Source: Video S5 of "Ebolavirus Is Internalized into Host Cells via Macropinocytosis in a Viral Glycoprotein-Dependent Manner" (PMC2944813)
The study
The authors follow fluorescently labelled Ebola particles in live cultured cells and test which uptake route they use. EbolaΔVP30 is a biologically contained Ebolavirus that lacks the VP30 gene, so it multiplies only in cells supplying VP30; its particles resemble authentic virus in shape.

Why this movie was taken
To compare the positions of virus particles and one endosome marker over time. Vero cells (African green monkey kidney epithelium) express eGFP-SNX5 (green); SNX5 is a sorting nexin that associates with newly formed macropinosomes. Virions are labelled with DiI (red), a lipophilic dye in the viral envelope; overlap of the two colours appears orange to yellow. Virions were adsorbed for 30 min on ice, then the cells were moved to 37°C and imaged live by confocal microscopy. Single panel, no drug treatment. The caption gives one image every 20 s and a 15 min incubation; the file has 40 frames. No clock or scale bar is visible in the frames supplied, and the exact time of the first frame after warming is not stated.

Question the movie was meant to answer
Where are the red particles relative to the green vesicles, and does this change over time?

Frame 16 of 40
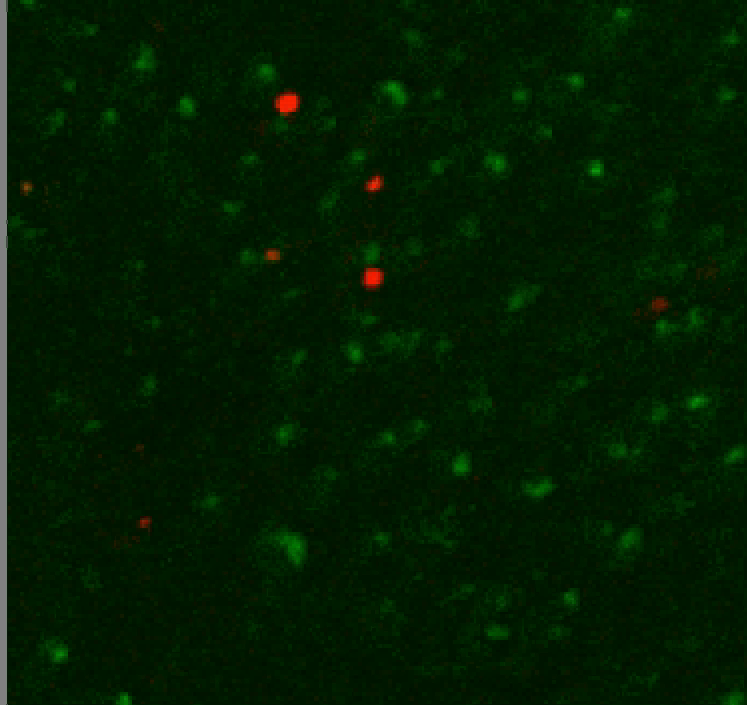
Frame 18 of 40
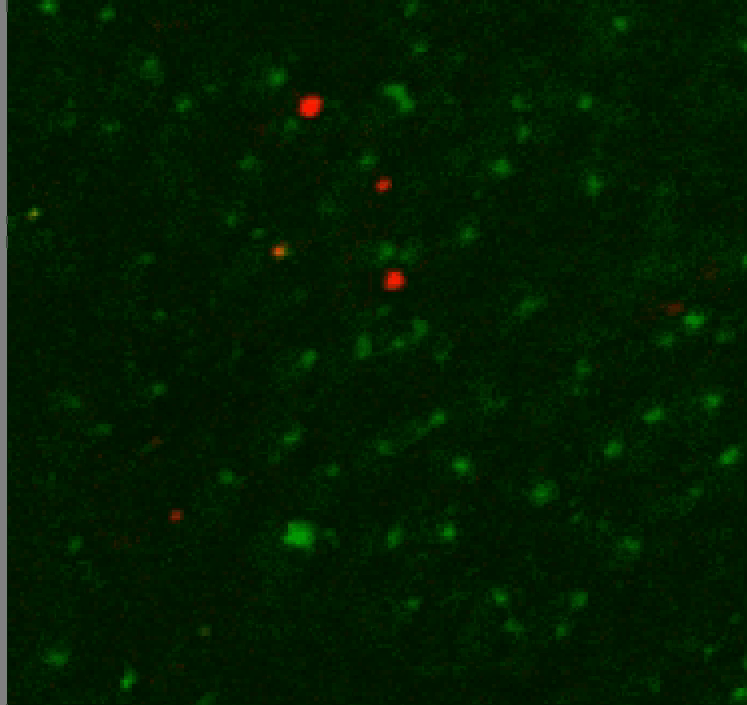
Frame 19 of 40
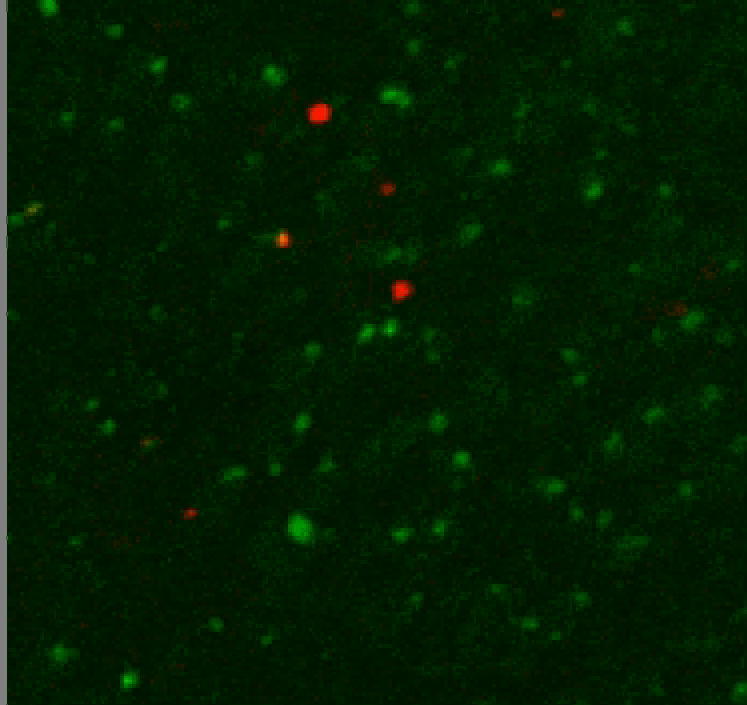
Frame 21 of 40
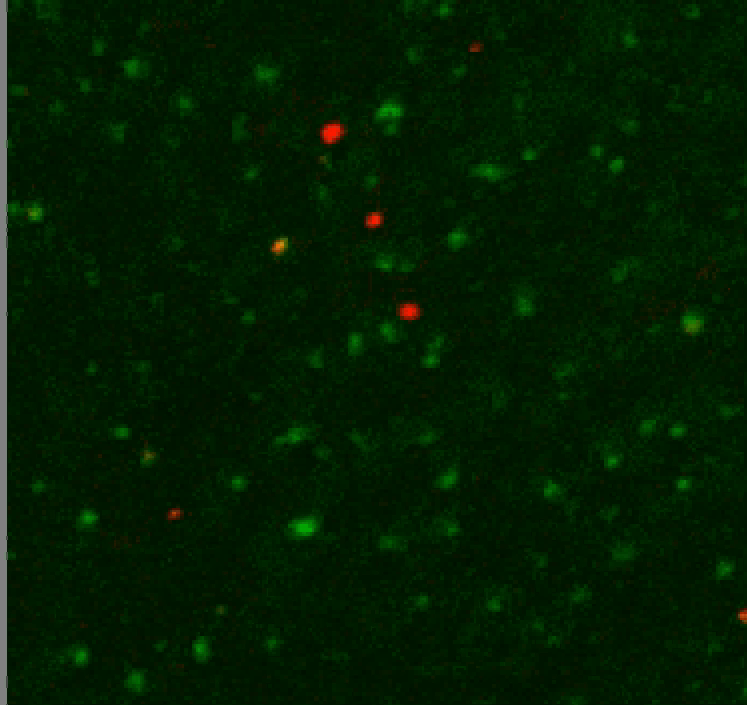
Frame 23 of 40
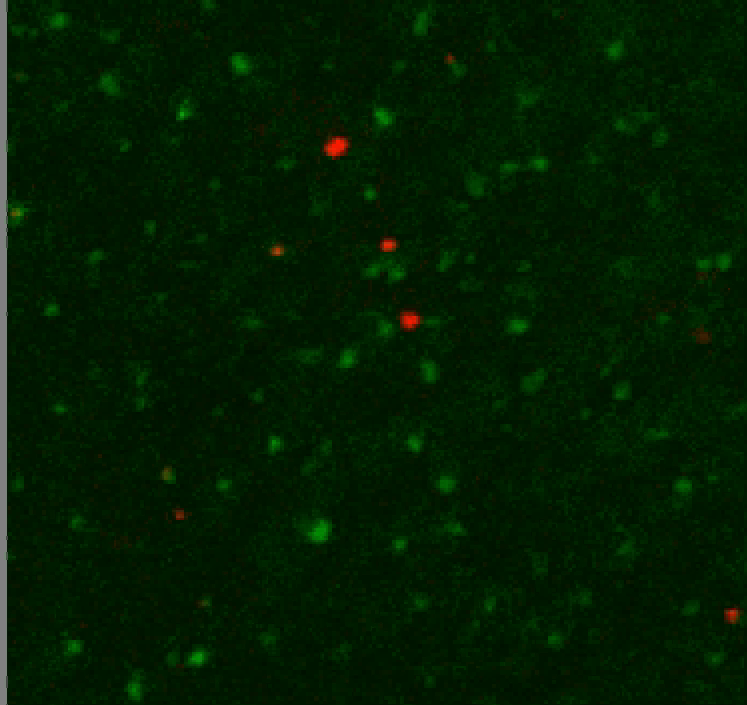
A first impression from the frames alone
A two-minute slip carries bare virions sideways together, past the SNX5 endosomes. Frames: before frame 16 these virions and several SNX5 structures show similar slow drift. Between 16 and about 22 the three widely spaced bare virions make a much larger common sideways displacement, while the resident SNX5 structure near the brightest virion shows no such shift and the small SNX5-positive virion does not follow. The displacement is not reversed. The lower-left bare virion follows for part of it and then leaves. Inference: the bare virions may sit on a common layer, such as the cell surface or cortex, that slides over the cytoplasm. Membership of this frame could then report which virions are still external. The brightest later gains SNX5 without leaving it, which would fit SNX5 reaching a surface or just-forming compartment.

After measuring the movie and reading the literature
Three bare Ebola particles slide together past endosomes
In one movie, three of five Ebola particles not yet carrying the endosome marker slid about one micrometre in the same direction past the endosomes in under three minutes, as if on a shared layer such as the cell surface, but what that layer is was not tested.

Ebola particles bound to a cell must reach an endosome, and this movie was shot to see when they meet SNX5. The first reader noticed that particles without SNX5 slide sideways together while SNX5 structures do not. The cause cannot be tested here: there is no membrane, actin or depth reference, no test of which virions are external, and none of five other movies repeats the event.

The motion itself is real. In this one cell, three of five bare virions that could be followed move by (+56,+38), (+45,+37) and (+54,+30) pixels between frames 15 and 23. The green field accumulates a median of (+6.5,+5.5), and none of 22 SNX5 spots tracked throughout moves 40 pixels. The same linker recovers such a shift when imposed on real spots. With Figure 3A's bar the slip is about 1 micrometre.

Several measurements limit it. The brightest and lower virions step almost identically (0.98, 0.95), but the far one matches only loosely (0.25, 0.76). The excess over nearby green is clear in x and weaker in y. Lower-field green spots move 20-33 pixels right, and one beside the lower virion moves 29 and returns. With a looser link limit 11% of green tracks reach 30 pixels. One small bare virion never joins; the lower-left shares x for a while, follows local green in y, and jumps back.

What carries the three? The plasma membrane and cortex is the simplest guess, about 45%, because surface viruses drifting with actin flow are well described. A lamella, an internal scaffold, matrix, tilt during focus drift (the far virion dims) and chance remain. Plain stage drift would move both colours.

The proposed use, that group membership reports being outside, is not supported. A bare virion is outside the group long before gaining SNX5, and the brightest gains SNX5 from frame 34 with its spacing to its bare partner unchanged. SNX5 can act at the cell surface, so that could be a cup or a new vesicle; the movie cannot tell.

In S4 virions drift with the green field; in S3 they move in differing directions; S1 is almost still but has no reference; S6 and S7 are weak tests. The passages read of the paper count overlap and do not mention common motion, though Figure 3A contains it. This is a single new instance of a known kind of drift, worth a membrane marker and an external quencher before more is claimed.

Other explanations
1. Overlying lamella, neighbouring cell margin or ruffle (about 17%). FOR: no cell outline in the field; S7 shows ruffling. AGAINST: stable geometry for 40 frames; no ruffle visible.
2. Virions already in marker-negative compartments on a moving internal scaffold (about 15%). FOR: externality untested; some green partly moves too. AGAINST: three structures ~7 um apart must move alike while most SNX5 vesicles between them do not.
3. Virions on matrix or debris shifting over the cell (about 8%). FOR: coherence. AGAINST: brightest gains SNX5 in place.
4. Drift, refocus or cell tilt (about 7%). FOR: shared jumps at 7->8 and 15->16; far-edge signal dims from frame 18; focus-like change at 25-26. AGAINST: plain stage motion moves both colours and is subtracted; tilt needs a large depth difference.
5. Chance similarity (about 8%). FOR: three particles, one event, picked after viewing. AGAINST: 0.95-0.98 step correlation for one pair, third with nearly the same vector.

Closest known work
Nearest: PMC2777510 (passages opened), review: drift coupled to retrograde actin flow is a general motion class of viruses on the plasma membrane. Same: slow directed drift at entry. Different: no Ebola in the part of the table seen, no group-versus-endosome comparison in passages read.
PMC2518865 (passages opened), HPV16 on HeLa: slow drift on the cell body, directed transport at actin-flow rate on protrusions; shown external there on protrusions by EM.
PMC2966440 (passages opened): SNX5 acts early and is transiently recruited to the plasma membrane after EGF; no virus motion.
PMC2940741 (passages opened): Ebola macropinocytosis-like uptake; no surface drift in passages read.
PMC2576169 (abstract only): SNX5 on new macropinosomes.
LEFT AS NEW: only one example of three Ebola virions sharing a ~1 um slip relative to SNX5 endosomes. Searches in checks gave no such report; they cover only titles and abstracts.

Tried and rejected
Whole-field green cross-correlation: biased to zero by a static pattern, with a diagonal side lobe, so not the main measure. Automated red linking: picked up stationary speckle in the main movie and S7, so its common-displacement figures are unreliable there. First positive control failed, too few links at a 12 px limit, then passed at 16-24 px. S4 co-motion rejected as slip because green drifts alike; some S4 seeds snapped to one another. S6 common motion rests on three tracks and was not confirmed by individual tracking. Tests that could not be run: membrane or actin marker, depth, external-virion quench.

